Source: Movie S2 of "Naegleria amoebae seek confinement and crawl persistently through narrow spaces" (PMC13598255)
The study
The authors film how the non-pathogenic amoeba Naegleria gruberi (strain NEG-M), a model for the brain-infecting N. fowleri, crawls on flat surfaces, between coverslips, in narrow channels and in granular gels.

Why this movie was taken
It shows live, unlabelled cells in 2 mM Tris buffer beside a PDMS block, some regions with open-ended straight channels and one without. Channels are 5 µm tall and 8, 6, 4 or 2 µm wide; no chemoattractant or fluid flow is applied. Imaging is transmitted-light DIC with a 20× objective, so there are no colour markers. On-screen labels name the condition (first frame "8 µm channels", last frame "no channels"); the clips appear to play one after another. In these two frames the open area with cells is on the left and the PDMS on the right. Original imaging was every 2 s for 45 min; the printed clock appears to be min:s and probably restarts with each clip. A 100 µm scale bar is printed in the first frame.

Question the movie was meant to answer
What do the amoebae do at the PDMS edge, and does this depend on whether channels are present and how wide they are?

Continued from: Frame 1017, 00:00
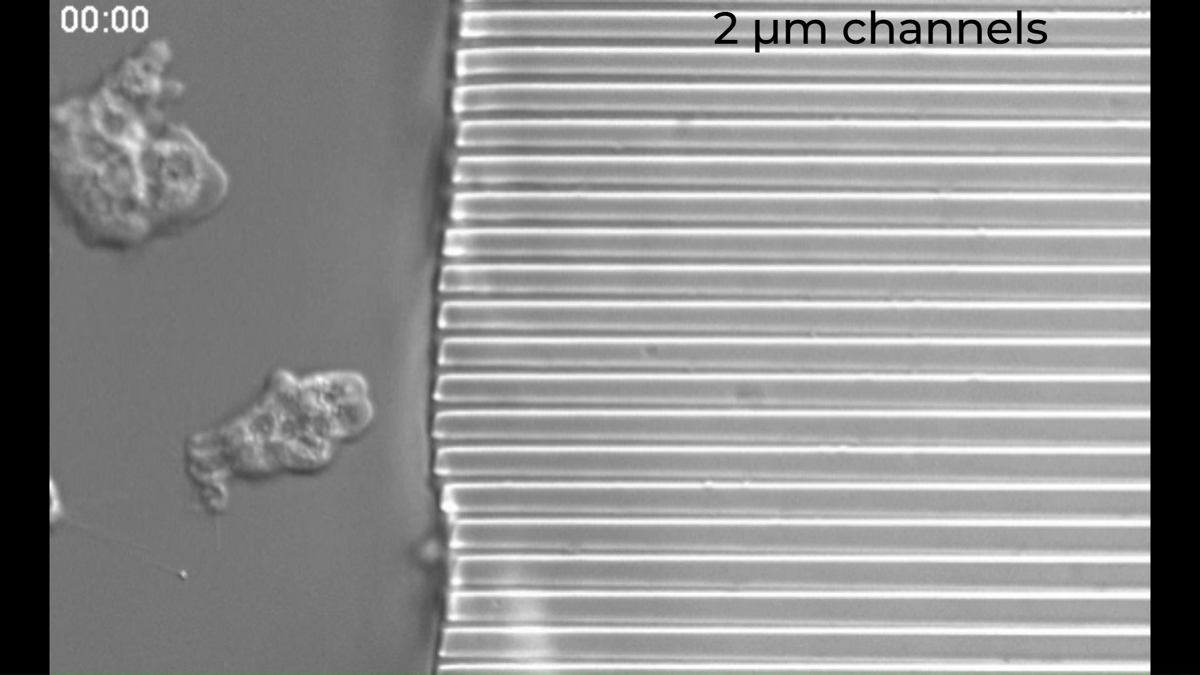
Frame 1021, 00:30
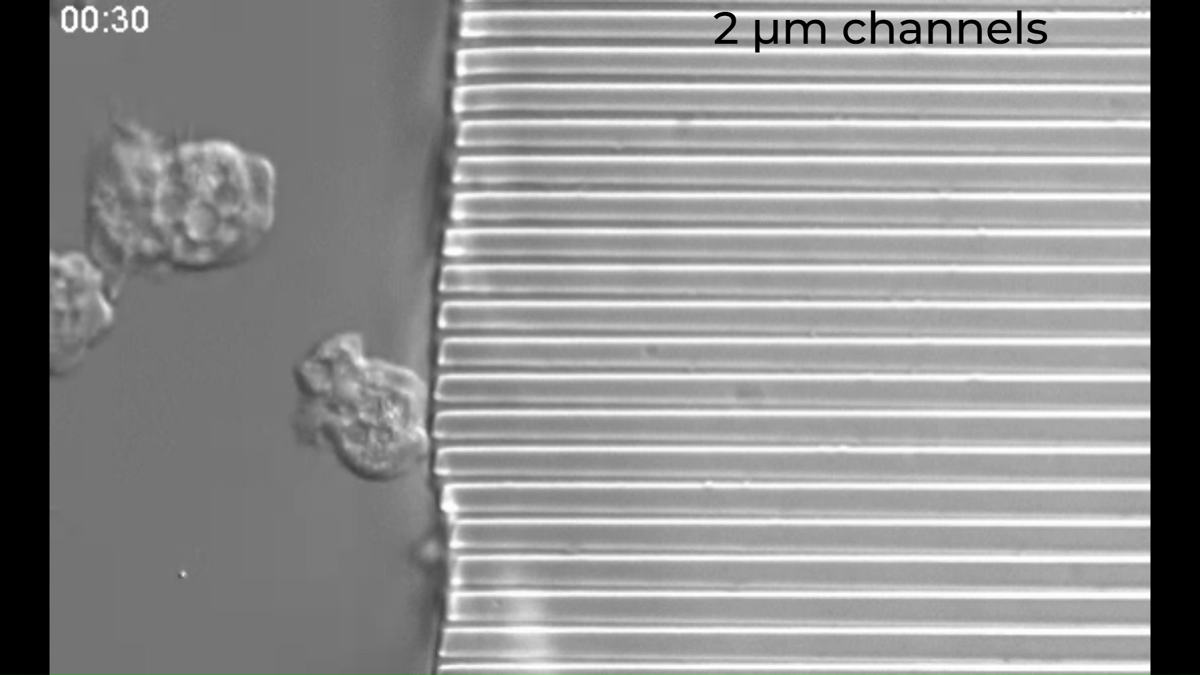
The leading amoeba closes the remaining gap and reaches the PDMS as its rear catches up with its front. The front advances about 9 µm in 30 s, near 19 µm/min, while the back moves roughly 18 µm, shortening the cell from about 31 to 22 µm. The narrow tail is drawn into a blunt, lobed rear, which supports calling it a uroid and fits actomyosin contraction. The front now lies within about 1 µm of the wall, so contact is probably just beginning, but no cytoplasm is visible in a 2 µm mouth. It is too early to call this refusal.

The amoeba farther back advances about 8 µm behind a smooth, granule-poor cap. That cap could be a pseudopod whose dense actin excludes organelles, or a bleb, freshly detached membrane filled by pressure; this contrast cannot tell them apart. Fine filaments trail from its rear, as described for the *Naegleria* uroid [PMC10646312]; they are likely membrane still stuck to the substrate. A clear, round compartment of about 6 µm fits a contractile or food vacuole. Another cell comes into view, so more candidates may arrive.

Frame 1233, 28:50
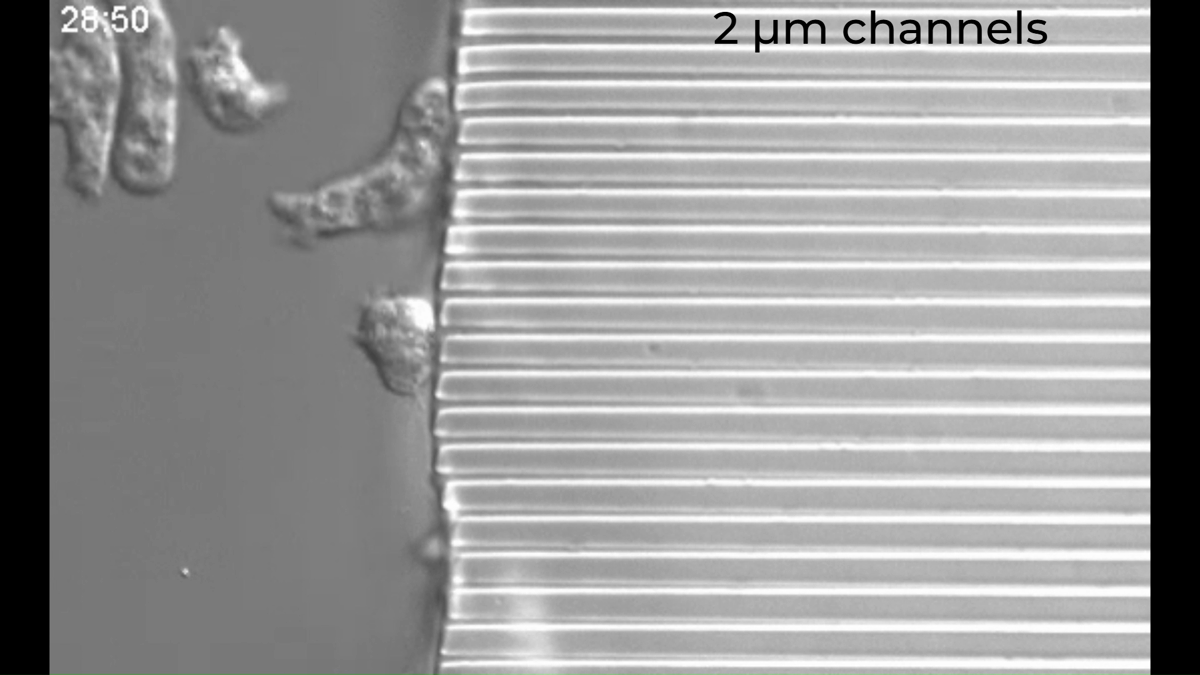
At 2 µm the amoebae probe the openings repeatedly, but no body passes through, although cells touch the wall from 00:50 on. Lack of contact therefore cannot explain the empty channels. Thin granular cytoplasm extends into channels beside wall-bound cells and is drawn back each time: to about 35 µm in one channel that is probed again and again from about 7:30 to 17 minutes, to about 43 µm in another at 14:00, and to about 30 µm in others between 19 and 25 minutes. At least seven channels are probed deeper than 20 µm. None is still occupied at 28:50.

A 40 µm probe in a 2 × 5 µm channel holds only about a fifth of a 16 µm sphere's volume, so fronts enter where bodies do not follow. A nucleus too stiff to squeeze through would fit, but so would cortical tension or drag. Whether the probes are actin-filled or pressure-driven is not shown.

Between probes, cells spread along the PDMS and creep over many mouths; one stretches nearly 60 µm at 05:10. At 28:50 another has its rounded front pressed along the wall and its tapered uroid still in the open behind, probably turning to follow the block. A bright, blurred body near it at the wall is probably raised off the floor.

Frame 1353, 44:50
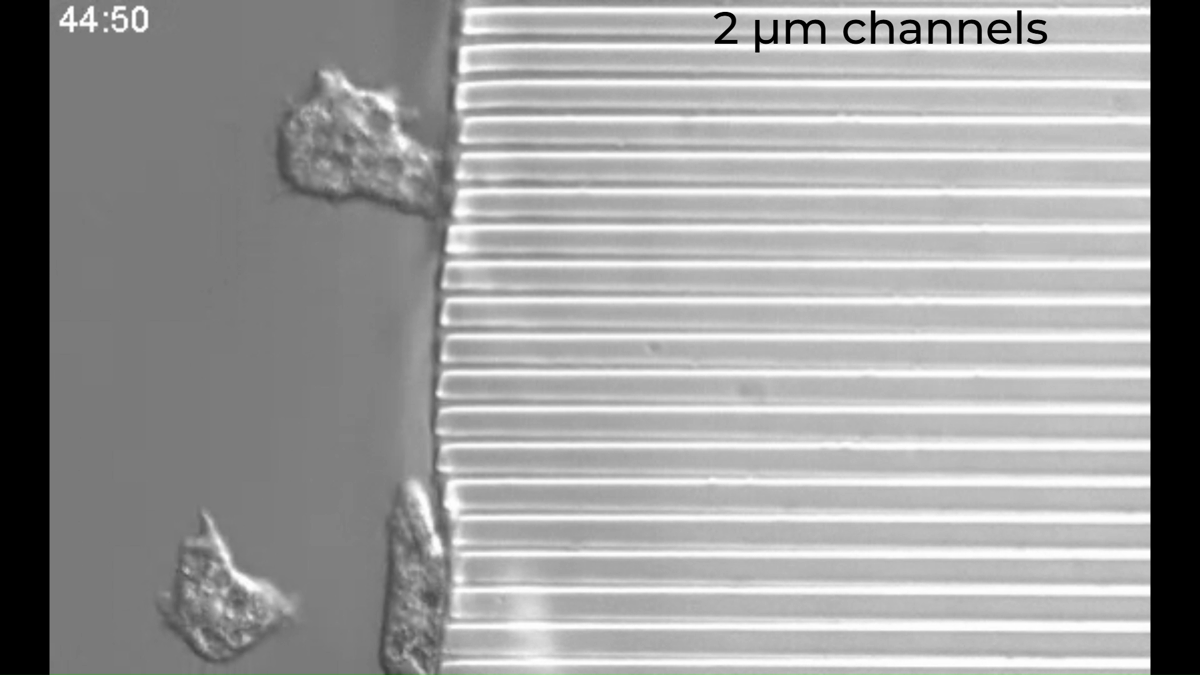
The amoebae still do not pass into the 2 µm channels, and deep probing has stopped, so most of what they do at the wall is follow it. They creep along it in both directions, at roughly 8 µm/min. One cell moves one way from 28:50 to about 35:00. Two others, end to end at 39:10, then travel the opposite way, crossing several mouths by 42:00. At 44:50 a stretched cell covers at least five mouths with none of its body inside.

The pair still tests the openings as it goes: near 40:00 thin cytoplasm reaches about 13 µm into two neighbouring channels beside the upper cell and is gone again a few minutes later. Earlier probes went two to three times deeper, but the channels are the same, so the cells rather than the openings differ, perhaps in how long they stay at one mouth.

Probably the front meets an opening too small for the body, and growth continues sideways, where the wall gives contact without squeezing. Stiffness of the nucleus or cortex could set that limit. Bright, blurred bodies at the wall near 34:30–36:00 and 40:00 suggest that some cells rise off the floor against the PDMS.

Away from the wall, cells show several competing lobes. One touches the PDMS with a narrow process at 44:50, but whether it is probing or leaving is unclear.

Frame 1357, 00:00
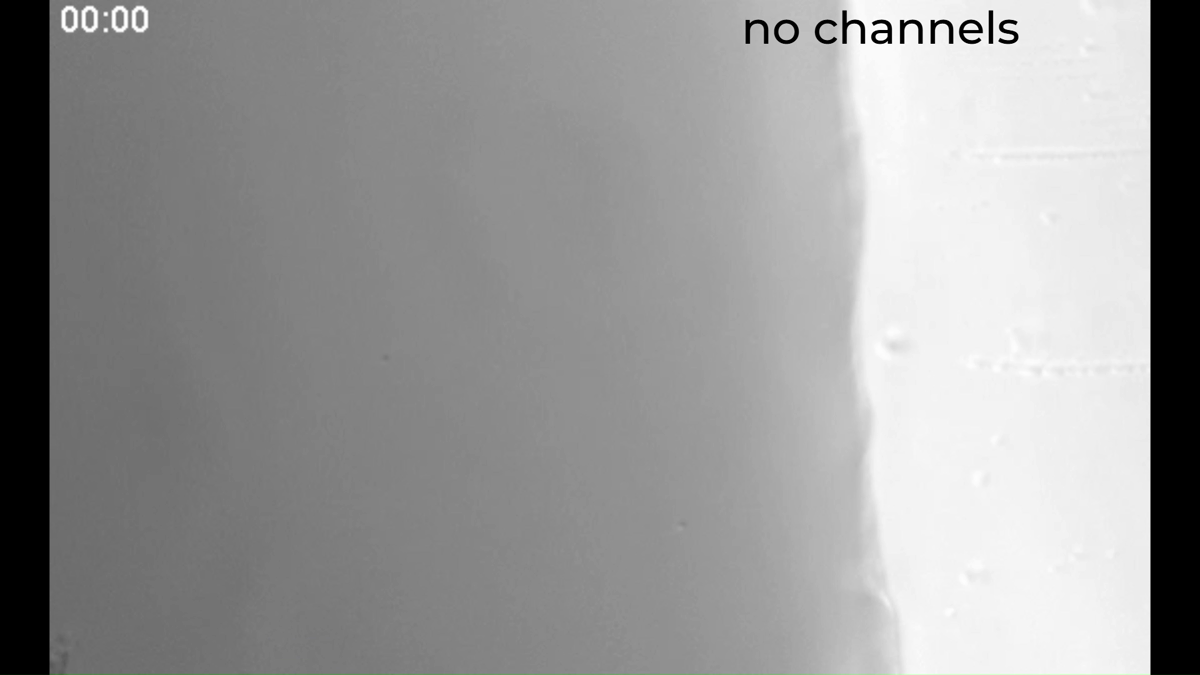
The trial without channels begins before the amoebae have reached the PDMS, so their response to a plain wall is still unknown. The cells at the 2 µm mouths are gone because the clip has changed, and not because they left. The only possible amoeba is a small granular piece at the far edge of the open area, roughly 135 µm from the wall. It is too incomplete to identify or to show a direction of travel.

This control can test my idea that contact redirects the cells. If amoebae also flatten and creep along a continuous edge, physical contact with the wall would be enough, probably because fronts blocked ahead keep growing sideways. If they mostly turn away, then the openings, or failed probes into them, probably help hold cells at the block. As before, an empty wall now reflects cell supply, not avoidance.

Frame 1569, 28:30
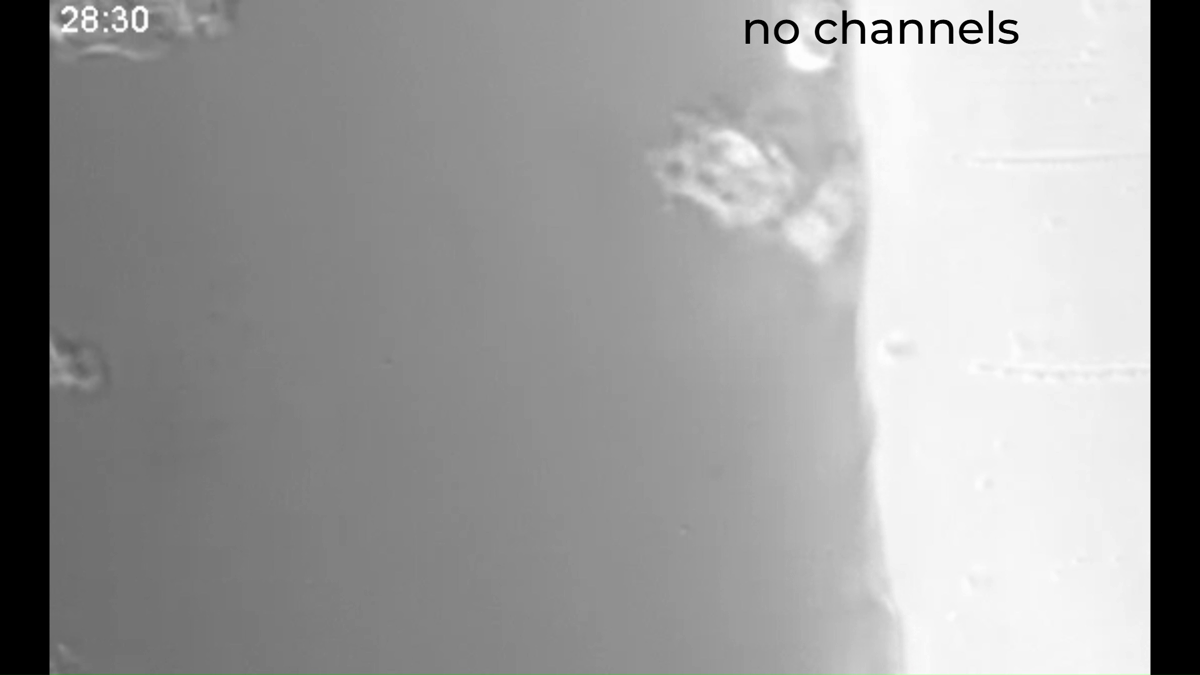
The amoebae flatten along a plain PDMS edge too, and then travel along it, so openings are not needed to redirect them. The first cell crosses the open area and is spread along the wall for about 35 µm by 17:40. A second joins it and creeps on past, and through the rest of the interval one cell after another moves along the edge in the same direction, at roughly 13–20 µm/min. At 23:40 one body stretches about 54 µm along the edge, with a rounded lobe pointing back into the open. Contact is probably enough for this: growth blocked ahead continues sideways, and adhesion to the wall may help. Why they share a heading here is not shown.

Several clear compartments about 5 µm across line up inside that body. They fit food or contractile vacuoles squeezed into file as it narrows.

By 26:50 three bodies queue along the wall, and by 28:30 they have moved on together, leaving the earlier stretch empty. One of them has swung off the edge into the open, so wall-following can end. Others at the wall turn bright and lose their sharp outlines, which suggests thick or raised bodies. No cytoplasm appears within the PDMS. Whether openings hold cells longer remains untested.

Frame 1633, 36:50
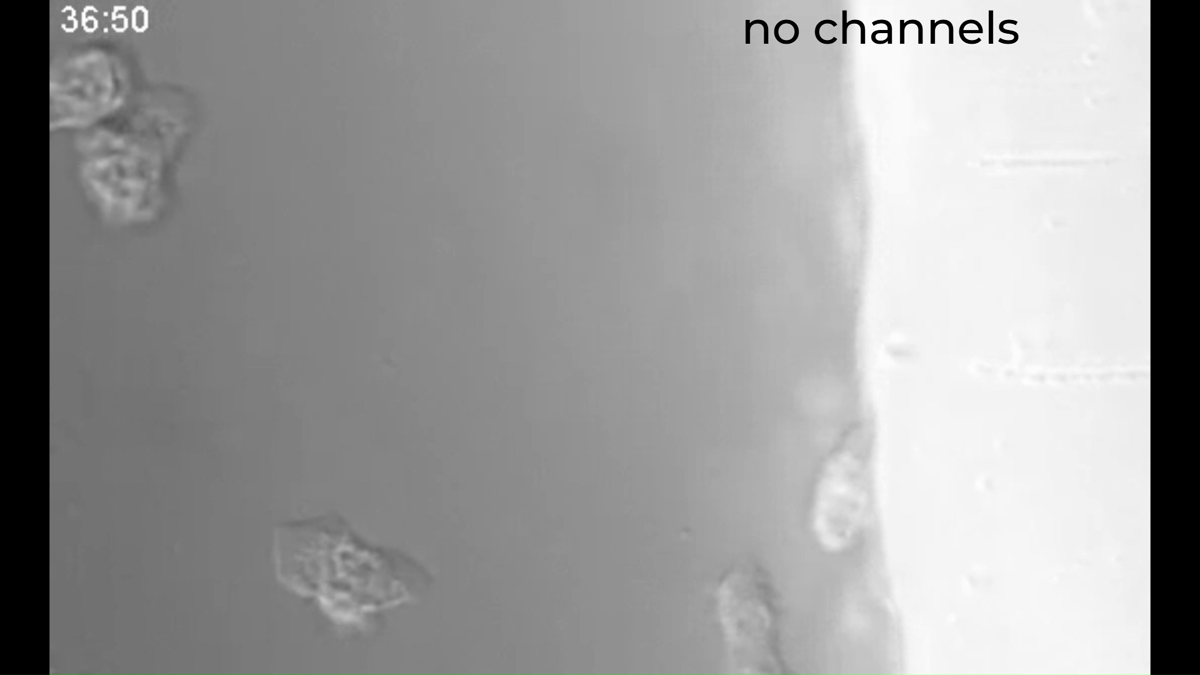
Without openings, the amoebae keep visiting the plain wall but do not stay in one place, so contact redirects them only temporarily. The body that swung off the edge at 28:30 moves obliquely away by 29:40, about 24 µm in 70 s (near 20 µm/min), and leaves the view. New cells arrive, and one wall-bound amoeba present at 35:20 creeps about 20–25 µm along the edge by 36:50, its narrow body parallel to the PDMS.

The bodies that stayed at the wall appear to climb it. From 28:50 to 30:50 they turn bright and then lose focus, and faint, blurred bodies persist and drift along the wall until about 36 minutes, while marks in the PDMS and a speck on the floor stay equally sharp. The cells, not the focus, have therefore moved, most likely up the vertical face, and an apparently empty edge does not prove that cells left. Height is not measured here.

In the open area, one cell shortens from roughly 38 to 28 µm between 35:20 and 36:50, with smooth margins on opposite sides, probably competing protrusions during reorientation.

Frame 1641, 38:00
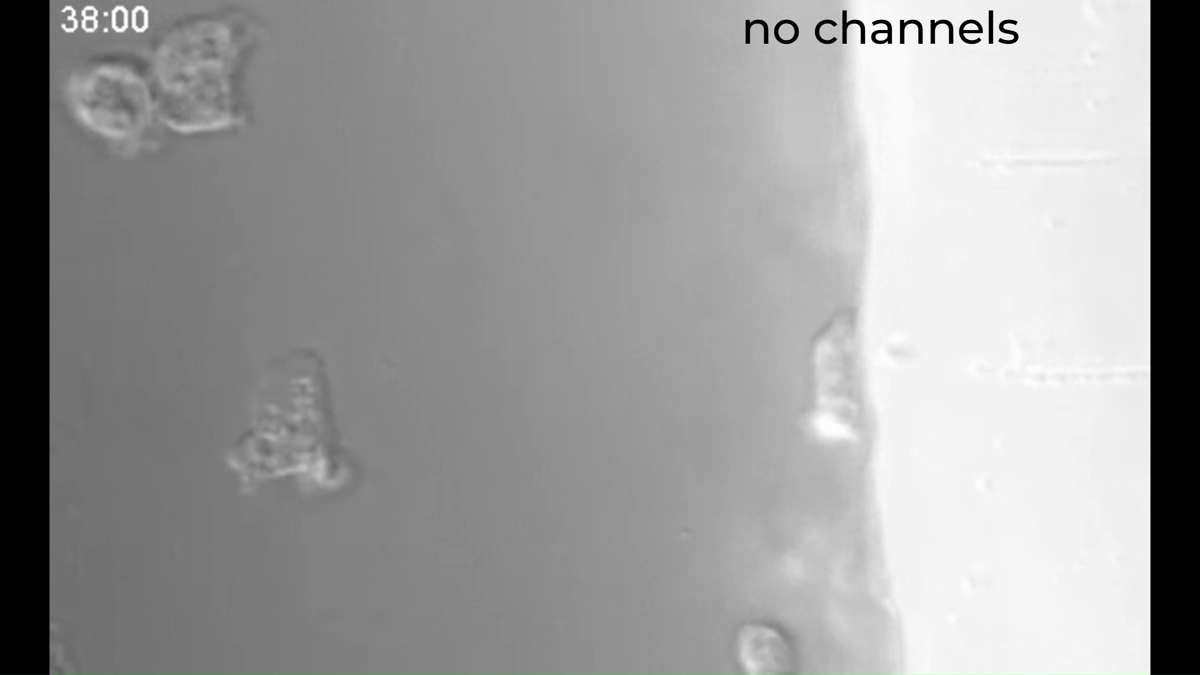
The plain wall steers an amoeba along its face without stopping it. The wall-bound cell keeps the heading it had before 36:50, and its front and rear each travel about 20 µm in 70 s (near 17 µm/min). It moves fast at first, almost stalls between 37:20 and 37:40 as it shortens slightly, then its front extends again. Its rear turns bright and blurred, probably a thick or lifted uroid where actomyosin contraction gathers the body.

In the open, the reorienting cell settles its competing fronts. The smooth lobe facing away from the PDMS enlarges by 37:20, and by 37:40 a granule-poor cap leads a knobby uroid. By 38:00 the front has swung to run roughly parallel to the wall, with two rear lobes still trailing.

A cell set back from the edge withdraws the opposite way, so no shared directional cue is evident. The blurred bodies keep changing beside the wall, consistent with out-of-focus amoebae on its vertical face.

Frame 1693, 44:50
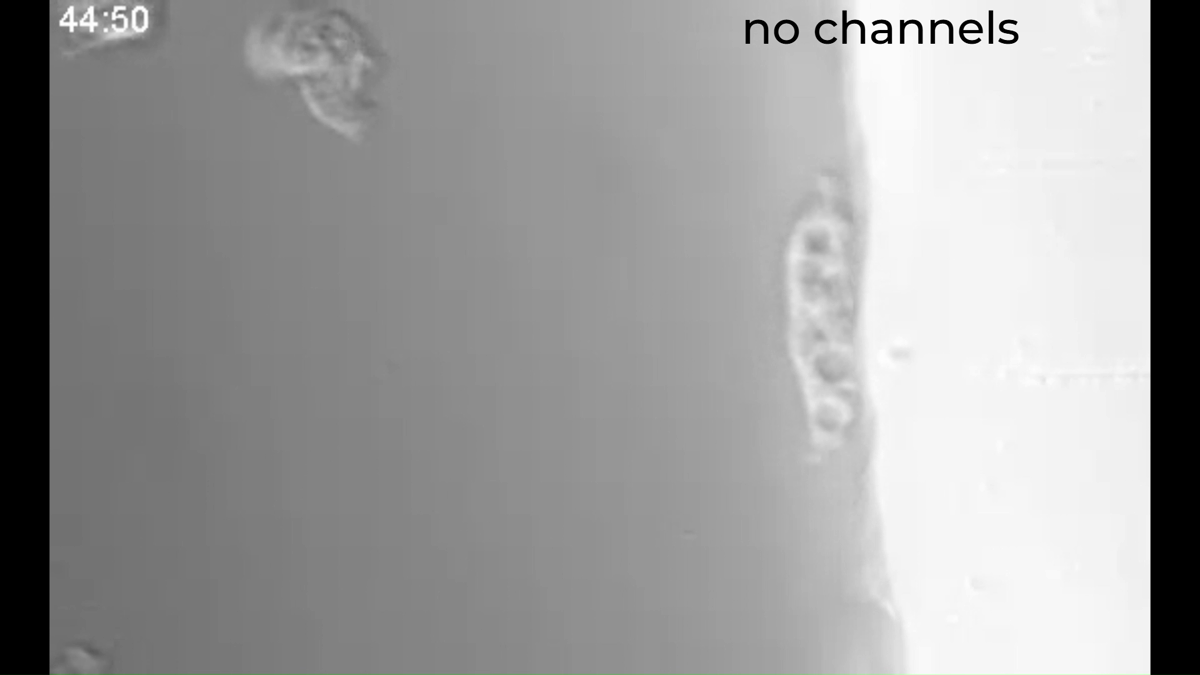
The plain wall keeps guiding amoebae along its face, and none enters the PDMS. The wall-bound cell holds its heading, moving about 29 µm by 39:20 (near 21 µm/min), then gathers into a bright, compact, roughly 14 µm body at 40:00, as if contracting or lifting. A blurred body farther back comes into focus at the edge by 40:00, which supports my climbing idea. By 41:20, a long cell lies there, probably the same one.

That cell creeps along the wall, its front advancing roughly 15 µm/min until 43:40. A tapered tail then reaches back to the wall, probably a uroid still adhering. By 44:50 the front has gained only about 5 µm and the body spans about 53 µm, so it has stretched more than travelled. Its clear compartments stay in file within one outline, favouring one cell.

In the open, the reoriented amoeba runs parallel to the wall behind a smooth front, so such headings do not require contact.

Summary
*Naegleria* amoebae crawl with actin-filled pseudopods and blebs, while adhesion and probably actomyosin contraction bring the rear along. They explored the PDMS edge without a supplied cue. At 8 µm, cells entered from about 03:10 and about eleven brought their bodies inside, ten leaving the view within 45 min; rears moved about 20–50 µm/min, and one 45 µm probe was withdrawn near 26:00. At 6 µm, about seven bodies entered, but probes cycled in and out, and one cell held fronts in two channels from about 25:00 until it poured into one just after 36:20. At 4 µm, most probes, up to about 80 µm deep, were withdrawn; two bodies entered, and one of them reversed about 50 µm after 39:40. At 2 µm, cells touched the wall from 00:50 and sent in thin probes up to about 43 µm, all withdrawn, and no body entered by 44:50. Beside plain PDMS, amoebae flattened by 17:40, crept along the edge and sometimes left; one still lay stretched along it at 44:50.

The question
The movie answers most of it. At the PDMS edge amoebae flatten, creep along the wall and extend fronts into any opening. Channels are not needed for wall-following (17:40–44:50, plain PDMS). Openings add probing at every width, and width decides whether the body follows: about eleven, seven, two and no bodies entered at 8, 6, 4 and 2 µm, although the narrower fields showed more channels. The limit for the body therefore lies between 2 and 4 µm under these conditions, while fronts still enter 2 µm. Preference for any width remains unresolved, because cell supply differed and each condition shows one field. Openings may also hold cells: no stretch of plain wall stayed occupied longer than about 9 min, against 20 min or more at 6, 4 and 2 µm, but crowding differed too.

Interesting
First, one body feeds two 6 µm channels until one front wins (25:00–36:20), and cells can back up even when wholly inside a 4 µm channel (39:40–43:20). Competing fronts could choose a path, while the nucleus or cortex limits passage. The sharing is clear, and the reversal nearly so; the mechanism is a guess. Live DNA dye would time nuclear passage against commitment, and actin staining inside channels would show whether probes are pseudopods or blebs.

Second, clear compartments line up in the wall-bound cell at 44:50, and one near a confined cell's rear looked larger at 45:00. Squeezing may rearrange vacuoles or affect water expulsion. The alignment is clear, but vacuole identity is uncertain. Membrane dye, fluorescent food and altered osmolarity could separate contractile from food vacuoles.

Third, cells beside the plain wall lose focus from 28:50 while the PDMS and floor stay sharp, and a blurred body comes into focus by 40:00. Cells probably climb the vertical face, hiding part of their residence there. Confidence is moderate. Fast z-stacks would test it, and walls with different coatings would show whether adhesion prolongs contact.

